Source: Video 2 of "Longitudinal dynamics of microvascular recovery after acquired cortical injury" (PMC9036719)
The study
The authors injure a small area of mouse cortex, by contusion or by light suction (aspiration), and use head-mounted miniature microscopes and two-photon imaging to follow small blood vessels and blood flow in living animals over weeks.

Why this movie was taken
It belongs to the aspiration series (motor cortex, about 2 mm wide and 500 µm deep). A GRIN lens was implanted at the injury site right after injury so that the same site could be imaged repeatedly. Mice were Tie2-Cre; Ai9 (tdTomato in endothelial cells), but this greyscale signal is most likely FITC-dextran injected into the blood: plasma is bright, and red blood cells are unlabelled and dark. Three panels, left to right, are labelled 9, 12 and 62 days post injury (dpi) and play side by side; probably the same mouse and field. Miniscope field about 700 × 450 µm, recorded at 60 Hz; no scale bar or running clock. Playback speed and whether the mouse was anaesthetised are not stated.

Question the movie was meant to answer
What do the vessels at the injury site look like at each of the three days, and is there visible blood flow in them?

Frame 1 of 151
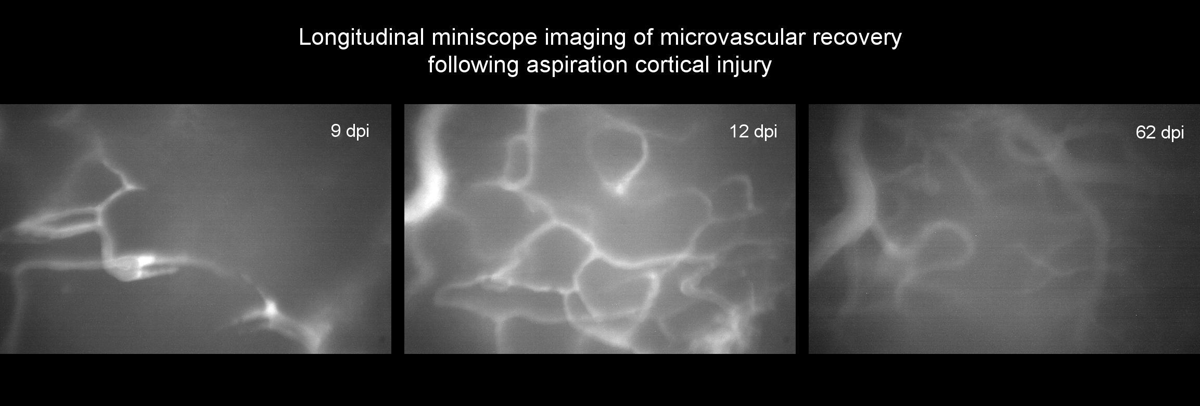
Cortical microvessels are endothelial tubes, supported by pericytes, that carry blood from arterioles through a branching capillary mesh to venules, delivering oxygen and glucose to neurons. Aspiration removes tissue along with its vessels, so surviving endothelium at the margin must sprout, join into loops and carry blood before the network can mature; in other wounds, hypoxia-induced VEGF drives this, and flow then decides which branches persist. The movie asks whether vessels at each stage are perfused: the label, probably plasma dextran, outlines lumens, and unlabelled red cells should pass as moving dark gaps.

At 9 days the site has only a few irregular, angular vessels with bright swellings, beside large areas with no resolved vessels. By 12 days, closed polygonal loops occupy much of the field between a wide vessel and, at the opposite corner, a tortuous tangle, which fits rapid angiogenesis and anastomosis, though a shift in focal plane could contribute. One curved branch ends in a bright spot, either a blind sprout or a vessel turning along the optical axis. At 62 days a broad branching trunk, a loop and finer branches remain, suggesting remodelling; their faintness may reflect dye dose or depth rather than lost perfusion. Filled lumens show that plasma has entered, but one frame cannot establish flow.

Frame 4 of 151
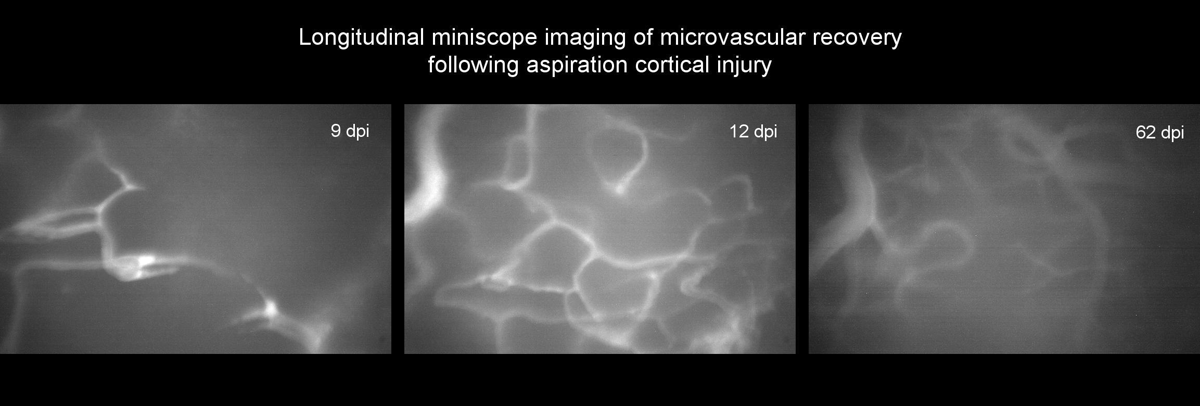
Blood is flowing at 12 and 62 days, because the contents of the vessels travel along walls that hold position. At 12 days, red cells and plasma gaps run as a train of beads along the lower side of the large polygonal loop, from its three-way junction with the neighbouring round loop toward the fork at the loop's far end. They advance about 20 µm per movie frame. If each frame is one 60 Hz camera frame, that is about 1.2 mm/s, within the 0.4–1.8 mm/s of medians reported for individual mouse cortical capillaries (PMC6750893), but the playback rate is not stated.

At 62 days a pocket of plasma appears at the loop's lower root, then in the short connection, then where the connection meets the broad trunk, with a darker, cell-rich stretch close behind. Blood therefore probably drains into the trunk, which suggests a collecting venule. This weakens loss of perfusion as the reason for the faintness of this part of the network.

At 9 days the large swelling brightens modestly while the beads in the thin branch by the pointed tip change every frame, so red cells are moving there too. No branch sprouts or regresses over so short an interval.

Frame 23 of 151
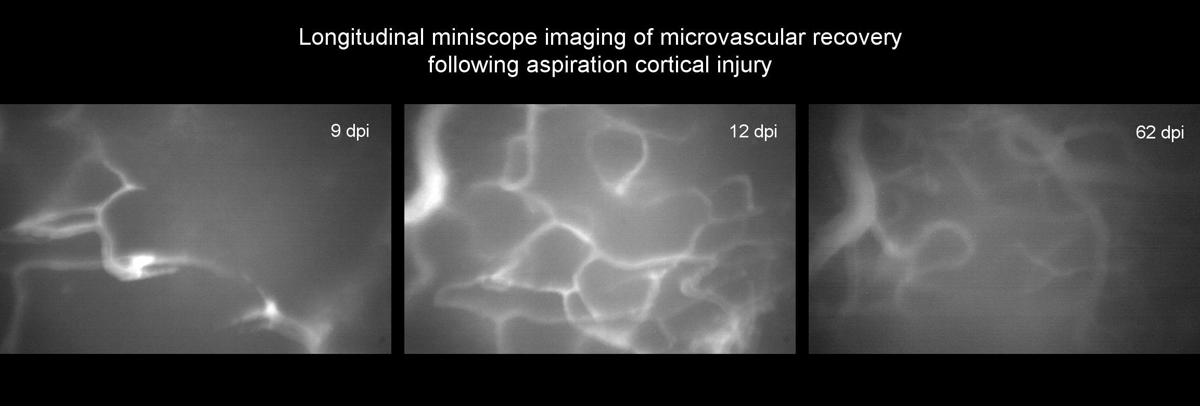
At 9 days, blood passes right through the large swelling. Plasma arrives along the long vessel that joins the swelling, brightens it, climbs the short limb beyond, and leaves along the adjacent arm of a hairpin formed by two near-parallel vessels, each stretch lighting one or two frames after the last. This ordered passage means the swelling is a perfused node with throughflow, not a stagnant pocket. Another plasma stretch reaches the swelling at the end of the interval.

At 12 days, the trains of red cells keep running along the polygonal loop's lower side toward the fork. A plasma pocket comes in along the long vessel that meets the two loops at their shared upper corner. There it divides, part entering the upper limb and part the shared limb down to the three-way junction. At capillary forks elsewhere, red cells divide unequally between daughter branches, which makes red cell content differ from branch to branch (PMC6750893). The nearby wide vessel stays evenly bright, probably because many red cells pass side by side and average out.

At 62 days a second, smaller plasma pocket moves from the loop's root into the connection near the trunk, again with darker blood behind it.

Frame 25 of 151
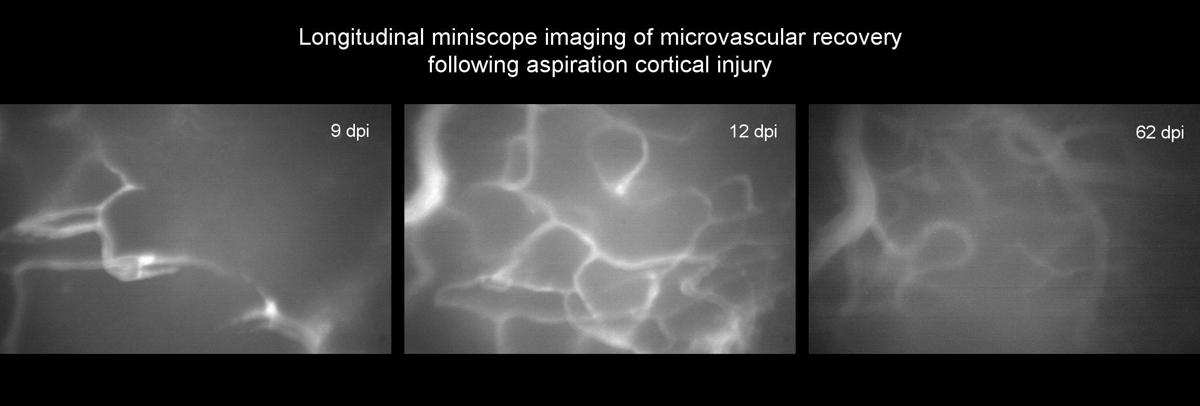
At 9 days, the plasma that filled the large swelling moves on and red cells replace it. The swelling's interior darkens within one frame, leaving a bright rim and a bright patch at one end, just as the short limb beyond it lights up; in the next frame the plasma reaches the near arm of the hairpin. The loss from the swelling and the gain downstream fit throughflow, whereas cells sloshing in and out would return plasma the way it came. The outline holds, so contraction or regression is unlikely. The bright patch at one end hardly changes, perhaps because it lies outside the main stream.

At 12 days, the divided plasma pocket travels on. In the upper limb it passes the apex and reaches the stretch leading down to the fork, where it makes a rounded bright spot. The three-way junction and the short branch leaving it lose their plasma as more cell-rich blood follows. A separate compact pocket moves down the round loop's opposite limb. Blood in both limbs of the polygonal loop therefore runs toward the fork. The 62-day network changes little.

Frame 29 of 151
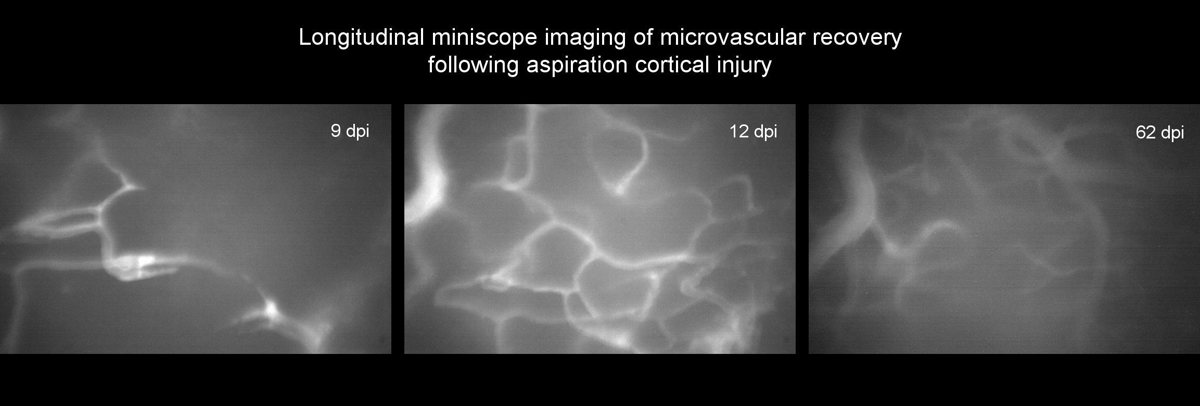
At 62 days, a plasma pocket runs round the small loop toward the trunk, with a run of packed red cells on its heels. It appears at the loop's root, then fills the far limb, and in the last step lies in the upper arc while the far limb behind it turns dark. The sequence gives the direction: root, far limb, upper arc, and on toward the connection. Pruning or collapse is far too slow to explain it, and a focal shift is unlikely because neighbouring vessels keep their appearance.

At 9 days, the plasma that left the large swelling passes along the near arm of the hairpin and away. Fresh plasma then refills the swelling, while a darker, cell-rich run follows up the limb and into the same arm. Alternating plasma and cells passing through in one direction explains this better than mixing in place; only the bright patch at one end persists.

At 12 days, the compact pocket continues down the round loop's opposite limb, and plasma lingers in the upper limb of the polygonal loop short of the fork. Neither loop changes shape.

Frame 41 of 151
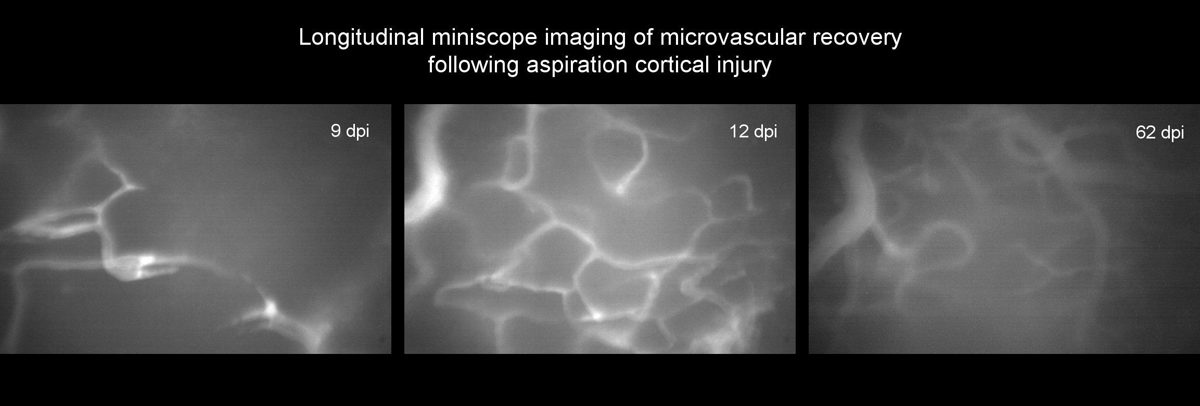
At 62 days, the plasma pocket leaves the loop's upper arc, passes through the connection and reaches the trunk within two frames. The dark run of red cells follows it over the same course, so the arc and then the connection lose their signal, and the far limb regains its own at once. Blood thus drains from the loop into the trunk, and the brief dimming was passing cells, not a blockage.

At 12 days, plasma reaches the round loop's lower junction along the near arm of a crosswise branch, the arm away from the opposite limb. A bright stretch lights the far part of that arm, then the part nearest the junction, then the junction and the start of the branch beyond, with dark cell-rich blood close behind. The limb from the three-way junction is not the source. Two further pockets cross the shared upper corner and run up toward the apex. Near the wide vessel, plasma runs down the fainter limb of the V-shaped branch into its bright spot, so that spot is being fed by flow and is more likely a vessel turning into depth than a blind tip.

At 9 days another plasma stretch crosses the swelling, the limb and the near hairpin arm in order.

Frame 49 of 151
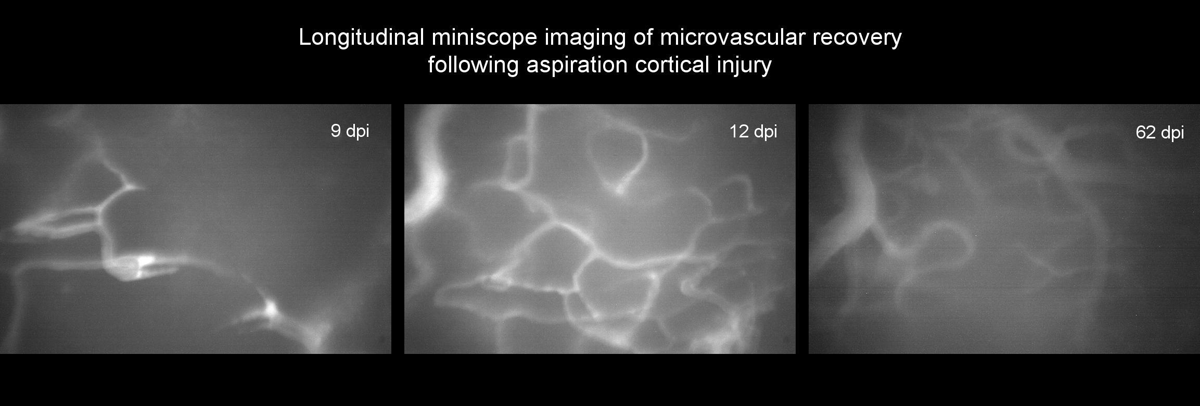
At 12 days, a long plasma stretch runs along the crosswise branch, from the round loop's lower junction past the opposite limb. The whole span fills, a short curved vessel beyond the opposite limb lights up with it and stays bright in the next frame, and by then the span behind has dimmed. The near arm of the branch and the junction turn dark first, so denser blood is following in the same direction. The branch's unchanged path argues against collapse. As the interval ends, a new plasma pocket appears in the near arm, upstream of the junction.

In the neighbouring polygonal loop, red cells and plasma still pass in fine beads from the three-way junction toward the fork, consistent with a narrow lumen carrying cells nearly in single file. Another pocket crosses the shared upper corner into the upper limb.

At 9 days, a cell-rich run follows the last plasma stretch out along the hairpin arm, while the swelling's bright patch persists. At 62 days the small loop stays filled, with no distinct pocket to follow.

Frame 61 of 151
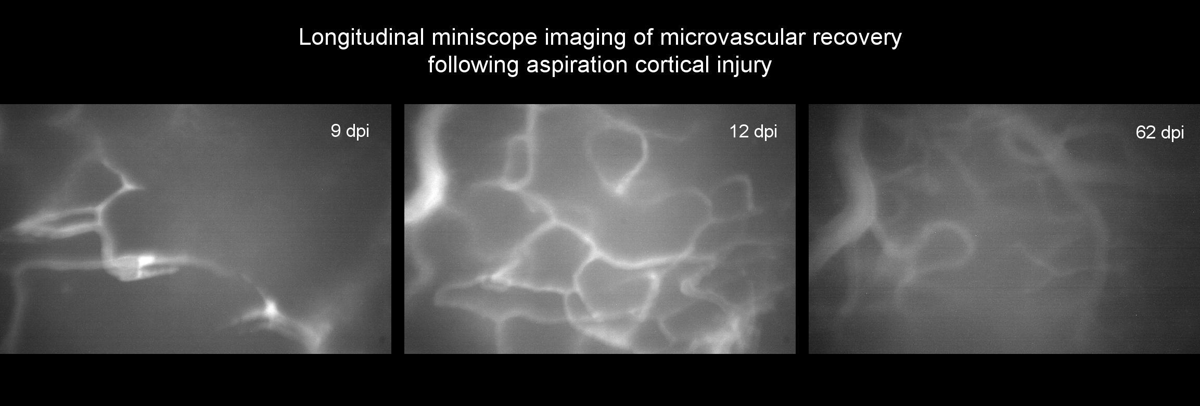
At 12 days, another plasma pocket runs the whole crosswise route: it comes along the near arm, lights the round loop's lower junction, moves on as a compact stretch to just short of the opposite limb, and then lights the curved vessel beyond. Each step takes one frame, so the pocket covers roughly 70–80 µm per frame, several times faster than the red cells in the polygonal loop's lower side. Repeated pockets on one route fit uneven spacing of red cells and argue against plasma trapped at the junction.

At 62 days, a plasma pocket followed by a dark run again travels from the lower root through the far limb and upper arc to the connection, and the trunk end of the connection brightens next. The loop is draining into the trunk as before.

At 9 days, several short plasma stretches enter the swelling in quick succession from its long feeding vessel, and one can be followed up the limb and out along the near arm of the hairpin. The swelling's interior changes as they pass, while the patch at its end stays bright.

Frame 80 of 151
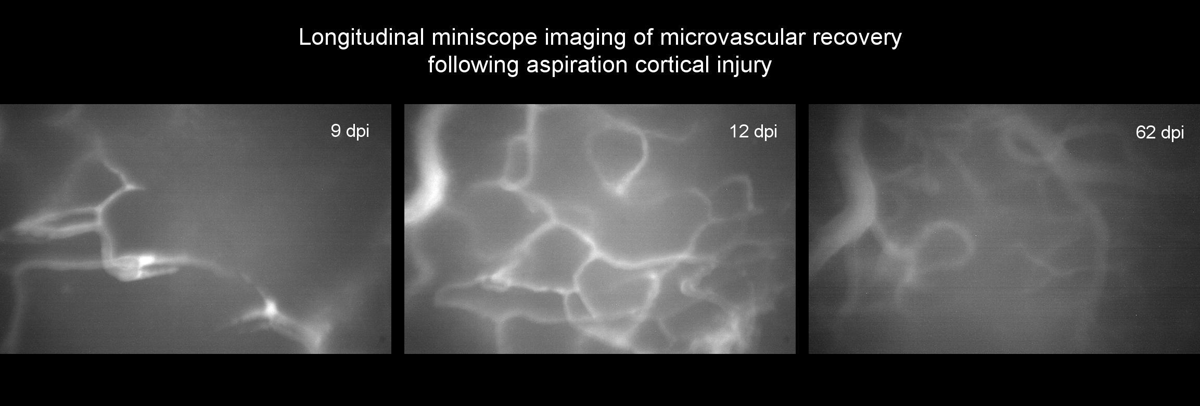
At 12 days, two separate inflows feed the loops. Plasma pockets enter from the long vessel at the shared upper corner and divide there: one part goes over the apex toward the fork, the other down the shared limb to the three-way junction. A longer plasma-rich stretch fills the long vessel, then the corner, then the whole upper limb and the three-way junction. The round loop's lower junction lights at about the same time, but its plasma has come along the near arm of the crosswise branch and goes on past the opposite limb. The two arrivals coincide without a link: the limb between the three-way junction and the lower junction does not carry the pocket down. Vessel paths stay fixed, so changing blood content explains this better than dilation.

At 9 days, two plasma stretches in turn fill the swelling; the first is followed up the limb and out along the hairpin's near arm. The hairpin's other arm carries blood the opposite way, toward the shared bend, so the two arms are in series with opposed flow.

At 62 days, a new plasma pocket reaches the loop's root at the end, coming from a lower tributary.

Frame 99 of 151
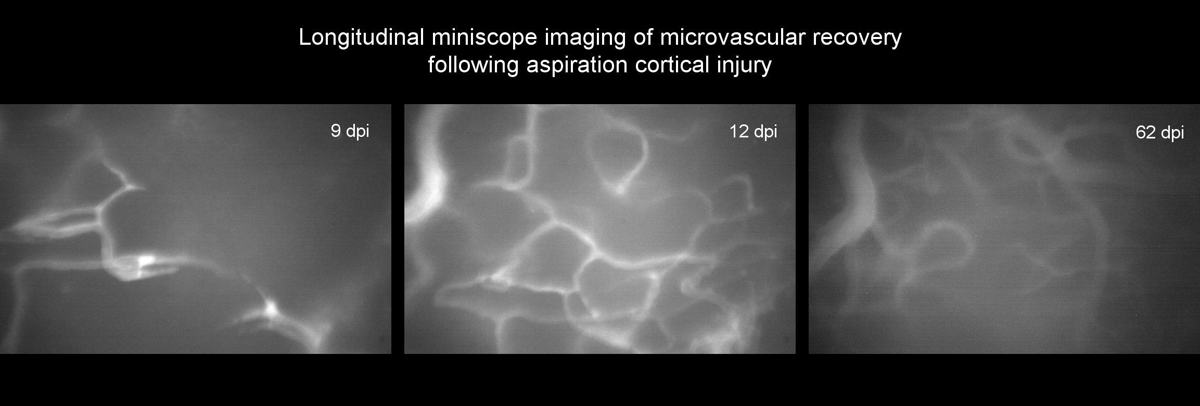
At 12 days, flow slows sharply in the polygonal loop's lower side. A last group of red cells leaves the three-way junction and moves toward the fork at about 9 µm per frame, less than half the speed at the start. Behind it the vessel fills with smooth, unbroken plasma, and by the end movement has almost stopped. The shared corner and crosswise branch still carry blood, so this is a local loss of driving pressure or of red cell supply, not a fall in flow everywhere. On the crosswise branch, another pocket runs from the near arm through the lower junction to the curved vessel beyond the opposite limb.

At 62 days, two plasma pockets pass from the lower root straight into the connection and trunk. Later one takes the long way round the loop, through far limb, upper arc and connection, with dark cell-rich blood behind each. The root therefore probably has both a direct path to the connection and the loop, and both drain into the trunk.

At 9 days the swelling is quieter, but late in the interval a weak plasma stretch still enters it from its feeding vessel.

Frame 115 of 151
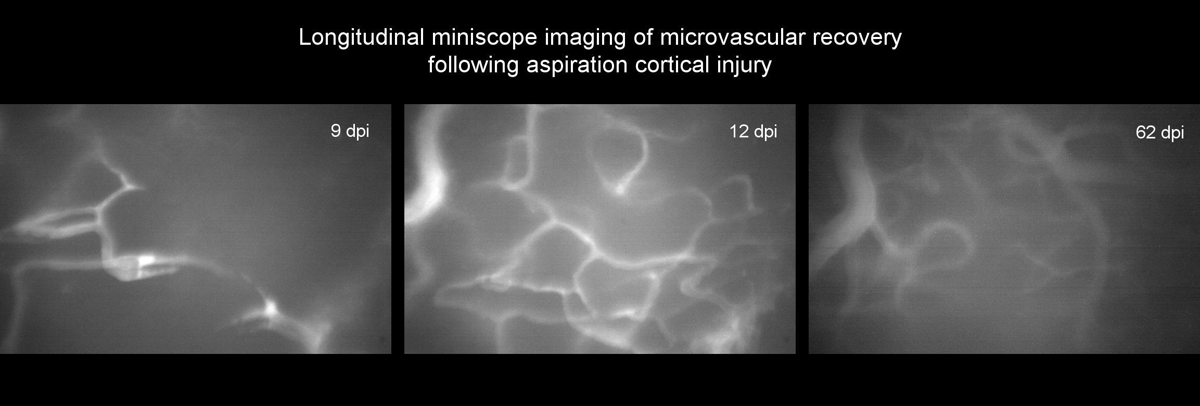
At 12 days, the polygonal loop's lower side is nearly stalled. Smooth plasma occupies most of its length from the three-way junction, while the red cells ahead of it only creep toward the fork in short steps. Toward the end the fork darkens with red cells, and those at the fork end begin to back up into the lower side. Packed cells at the fork may be raising resistance there, so that blood arriving over the apex pushes against the lower side; the movie shows the crowding but not the pressure.

The crosswise branch keeps flowing. Two plasma pockets arrive along its near arm, cross the round loop's lower junction and move on toward the opposite limb, the first as far as the curved vessel beyond. Flow in one vessel can thus fail while its neighbour is well perfused.

At 62 days a plasma pocket moves from the loop's root into the connection and on toward the trunk, with darker blood behind.

At 9 days a plasma pocket travels along the tip-side arm of the hairpin, turns at the bend and returns along the arm nearer the swelling, showing opposed flow in the two arms. Other stretches still cross the swelling.

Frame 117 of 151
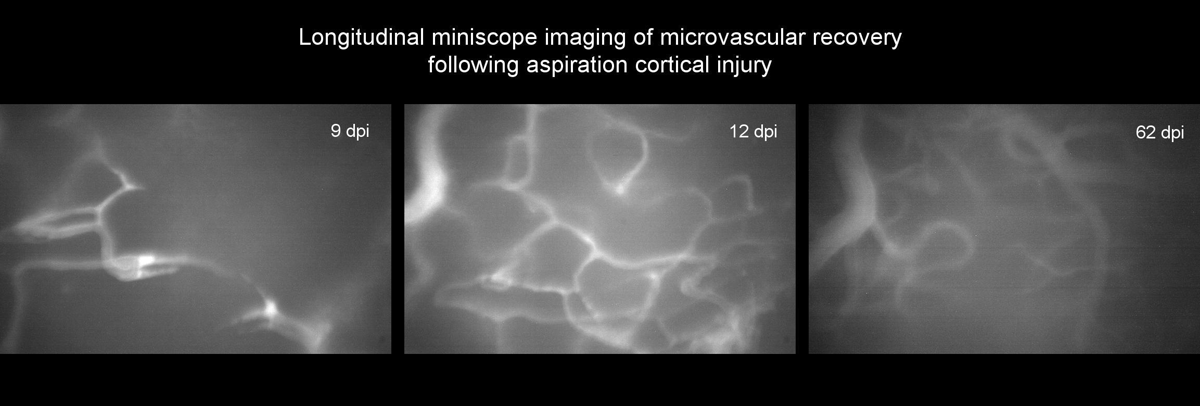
At 12 days, red cells are now moving backward in the polygonal loop's lower side: cells that had gathered at the fork are entering the plasma-filled stretch and heading toward the three-way junction. The wall keeps its course, so this is reversed flow, not constriction. Two inflows meet at the fork, one over the apex and one through the lower side, so a small change in pressure between them could turn a nearly stalled segment round.

In the crosswise branch the plasma stretch moves on past the round loop's opposite limb. It vanishes from the branch within one frame just as the curved vessel beyond that limb brightens, and the signal then shifts farther along that vessel. This ordered passage fits continued throughflow better than a pocket oscillating in place. Weaker plasma follows in the near arm, upstream of the lower junction, and has not yet crossed it.

The 62-day vessels show no clear change. At 9 days the swelling darkens slightly as a more cell-rich run enters, and weak plasma leaves along the hairpin.

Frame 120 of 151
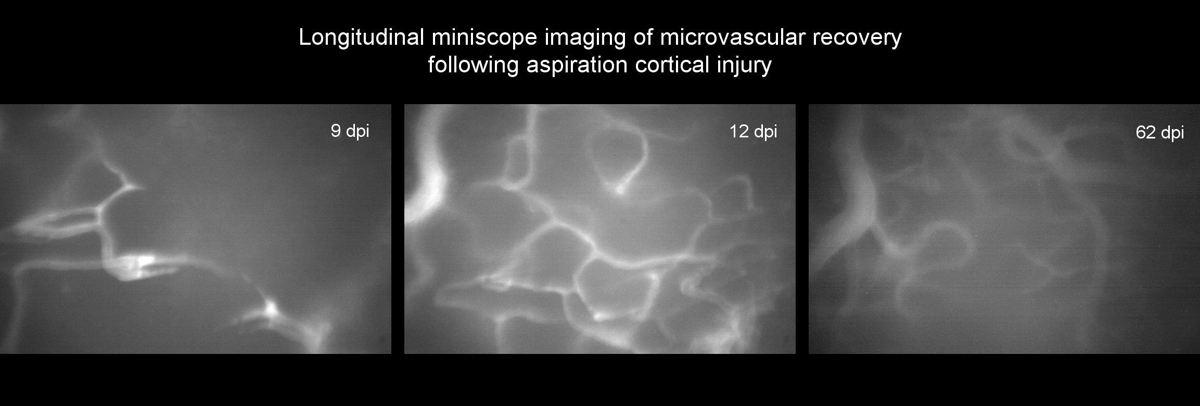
At 12 days, the reversal in the polygonal loop's lower side gathers pace. The leading group of red cells moves from near the fork to the middle of the vessel in about two frames, toward the three-way junction, while the fork behind stays dark with cells. The plasma ahead of it shortens, as it must if it is being pushed back out through the junction. Elsewhere, angiogenic and cortical networks contain segments with little pressure difference between their ends, which are the ones most easily stalled or turned round; that is a likely but unproven reason here.

The round loop's lower junction receives another plasma pocket, and it comes along the near arm of the crosswise branch: the arm lights first, then the junction, with dark blood behind it in the arm and a further pocket already upstream. The limb between the junction and the three-way junction shows its own fine beads, unrelated in timing, so it may cross at another depth or carry a separate stream.

At 9 days a plasma stretch travels along the feeding vessel into the swelling. The 62-day vessels hardly change.

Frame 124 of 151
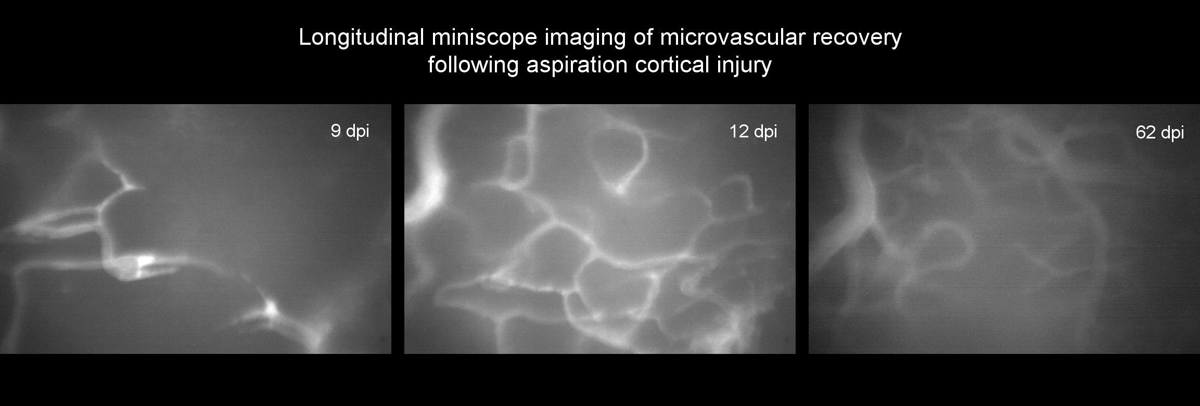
At 12 days, plasma flows along the crosswise branch in a train of separate pockets, from the near arm through the round loop's lower junction to the opposite limb. One pocket lies about 50–60 µm past the junction while the next is already in the near arm; that one then lights the junction as the first reaches the curved vessel beyond. The span between fills, and finally plasma remains mainly at the far end. The branch keeps its course, so passing red cells, not constriction, explain its dim spells.

In the polygonal loop's lower side the backward-moving group of red cells has travelled roughly 60 µm from near the fork in about four frames, and now halts just short of the three-way junction.

At 62 days, a plasma pocket and the dark run behind it pass through the far limb, upper arc, connection and trunk end in successive frames. This repeat confirms drainage from the loop into the trunk.

At 9 days, the plasma that entered the swelling passes up the limb and along the near arm of the hairpin.

